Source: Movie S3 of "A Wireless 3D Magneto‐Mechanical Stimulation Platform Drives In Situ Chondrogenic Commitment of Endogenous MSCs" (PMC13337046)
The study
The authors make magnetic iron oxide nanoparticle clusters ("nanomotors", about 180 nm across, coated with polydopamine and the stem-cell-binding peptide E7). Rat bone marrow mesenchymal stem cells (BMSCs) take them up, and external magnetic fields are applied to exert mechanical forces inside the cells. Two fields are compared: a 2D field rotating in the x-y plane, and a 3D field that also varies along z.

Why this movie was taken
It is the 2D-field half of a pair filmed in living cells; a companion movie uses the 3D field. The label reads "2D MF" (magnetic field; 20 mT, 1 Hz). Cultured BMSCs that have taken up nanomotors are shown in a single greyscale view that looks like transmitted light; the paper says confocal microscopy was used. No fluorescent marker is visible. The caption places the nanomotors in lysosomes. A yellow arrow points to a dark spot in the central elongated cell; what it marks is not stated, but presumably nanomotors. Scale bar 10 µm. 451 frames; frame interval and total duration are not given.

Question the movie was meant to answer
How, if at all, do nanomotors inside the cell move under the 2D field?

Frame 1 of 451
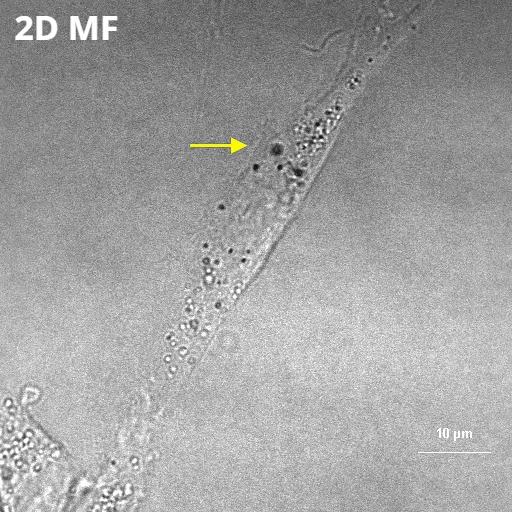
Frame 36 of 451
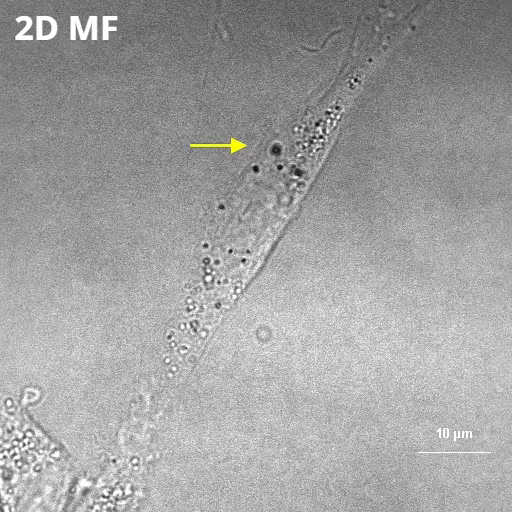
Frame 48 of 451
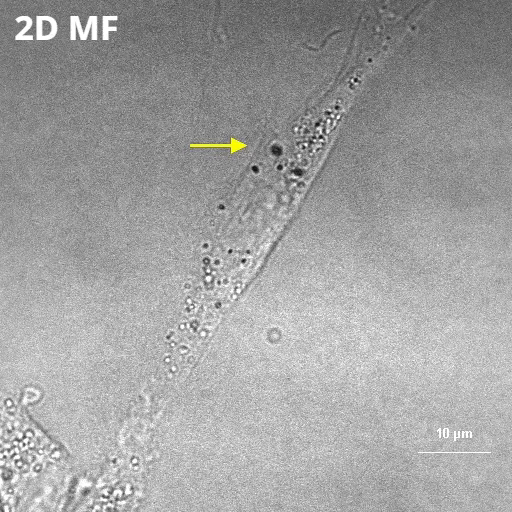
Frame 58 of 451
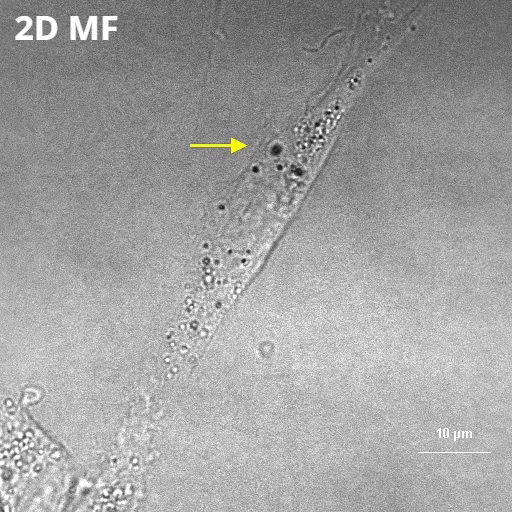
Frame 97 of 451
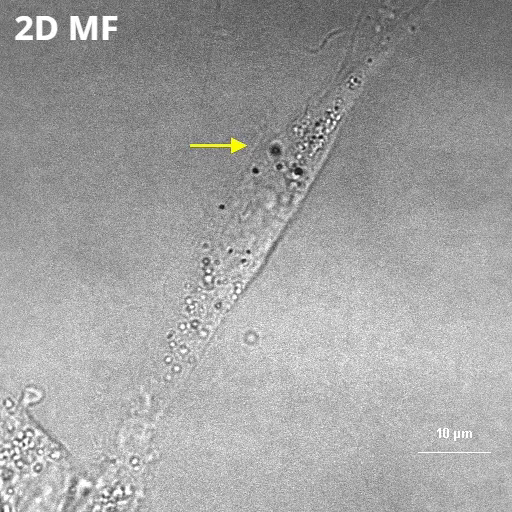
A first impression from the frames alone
The spinning body barely stirs its surroundings: far less drag on neighbours than a simple fluid predicts. Frames: the arrowed body (about 2 µm across) makes about 60 turns, while neighbours a few micrometres away move only about 0.5-0.6 µm net in the whole movie. Established physics: a sphere spinning in viscous fluid carries the fluid round at about (radius cubed x angular speed / distance squared). Inference: with 1 µm radius and 1 Hz, points 2.5-3.7 µm away would move at roughly 0.5-1 µm per second, so tens of micrometres in a minute. Even a 0.5 µm radius core would carry them several micrometres. The rotation is therefore mechanically screened: either the cluster spins in the lumen under a still membrane, or the cytoplasm around it acts as an elastic solid that slips at the organelle surface. This bears on the question the notes leave open (cluster in lumen versus whole lysosome turning) and on where the mechanical force is delivered.

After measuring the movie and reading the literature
Spinning magnetic cluster barely stirs the cell
In one stem cell, one magnetic cluster makes about 60 turns while material 2-4.5 micrometres away drifts round it by no more than about a tenth of a micrometre, far less than if it were stirring a simple open fluid; what blocks the flow was not tested.

First, the limits. This is one clean rotor in one cell. There is no membrane label, no cytosolic tracer and no field-off control in the movies I opened. The companion 3D-field movie gave no comparable one-way rotor in 0 of 7 driven spots, so the finding is not replicated.

Within that limit the observation holds. The arrowed body turns counter-clockwise about 60 times, with the rotation signal 53 times noise in that sense and none in the other. Its apparent radius is about 0.8 µm. Three dark neighbours 2.4-4.2 µm away shift 0.6-0.7 µm in total. All visible texture at 1.8-4.5 µm drifts round the body by 0.11 µm on average; without those three bodies by 0.03 µm, which is within chance for random centres.

I checked that the method could see flow. A sphere of that radius in open fluid would carry the texture about 22 µm. Flow of 3%, 1% and 0.3% of that, added to the real frames, raised the reading clearly and in order; at full strength tracking breaks down and the rings visibly turn. The measured drift is about 0.5% of the open-fluid figure. In water, objects beside rotating chains do circulate, 3-5° per turn, though chains are a different shape.

Several results go against a simple story. The surroundings are not frozen: texture decorrelates over the minute and windows wander 0.2 µm in no common direction. All three dark neighbours shift in the spin sense, and with them included the drift exceeds 98% of random centres. At least one neighbour shows the drive itself. And the percentage depends on radius cubed: a 0.3 µm rotor would predict 1.1 µm, making the drift about 10%. Thin-cell confinement was not modelled.

The cause is inferred. The likeliest is ordinary: the cluster spins in lysosomal fluid inside a membrane that does not turn. A whole lysosome slipping in solid-like cytoplasm remains possible. The movie does not decide between them.

The source paper states constrained fixed-axis rotation and simulates flow in the lysosome; I found no measurement of flow around a rotor. It does report faster lysosome movement under the 3D field. The nearest paper opened, MagLMP, reports assemblies rotating in lysosomes mostly clear of the membrane. What remains new is a single-rotor upper limit on stirring outside.

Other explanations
(1) Whole lysosome turns and slips in an elastic cytoplasm (~20%). For: 3 of 3 dark neighbours shift in the spin sense and two level off. Against: 60 turns require steady slip; passive texture shows no such twist above chance. (2) Smaller rotor or confinement by the thin cell (contributes; ~20% that it is the main cause). For: radius 0.3 µm predicts only 1.1 µm, and near-wall decay was not modelled. Against: the rotating signal peaks at 0.7-1.0 µm, though optics may enlarge it. (3) Poor tracers: neighbours magnetic or anchored. Partly true: the isolated spot has a weak same-sense rotation signal (7.3 against 1.6 times noise) and the compact one wobbles without a net sense (4.0 against 3.9). Visible texture may be network while clear cytosol flows through it; not excluded. (4) No true rotation (<5%): 53 against 0.5 times noise. (5) Neighbour shifts are dipole attraction or ordinary transport: not excluded, since radial shifts are as large.

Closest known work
PMC12909937 (MagLMP, Cell Res 2026; opened by keyword) is nearest. Same: nanomotor assemblies seen rotating in lysosomes at 1 Hz; most not touching the membrane; vortex and wall shear modelled inside the lysosome. Left as new: a measured upper limit on circulation outside, for one rotor. PMC4728338 (opened by keyword): wires outside membrane compartments rotate in cytoplasm and give viscosity; no surrounding flow in what I read. PMC2850365 (opened by keyword): chains of magnetic endosomes oscillated; elastic and viscous surroundings; no full spin in the passages read. PMC9512794 (opened by keyword): ~86% of rotation sensors tightly wrapped, expected to turn with the phagosome; a contrast to free spin. PMC5638882, PMC11304332: abstracts only.

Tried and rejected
Drift: cell-region registration changes ~0.12 px. Repeated frames: none. First angular-mode test used the wrong sign, corrected in a check. S4 as replication: rejected, no clear rotor; an earlier wider S4 list of 12 spots ranged -0.089 to +0.036 µm, random SD 0.045. Passive co-rotation: not above random centres without the dark bodies; above 97.8% of them with the bodies included. Core wander, 58-72 nm in the spin sense, does not locate the membrane. Quantitative use of S1 rejected: elongated chains, magnetic neighbours.

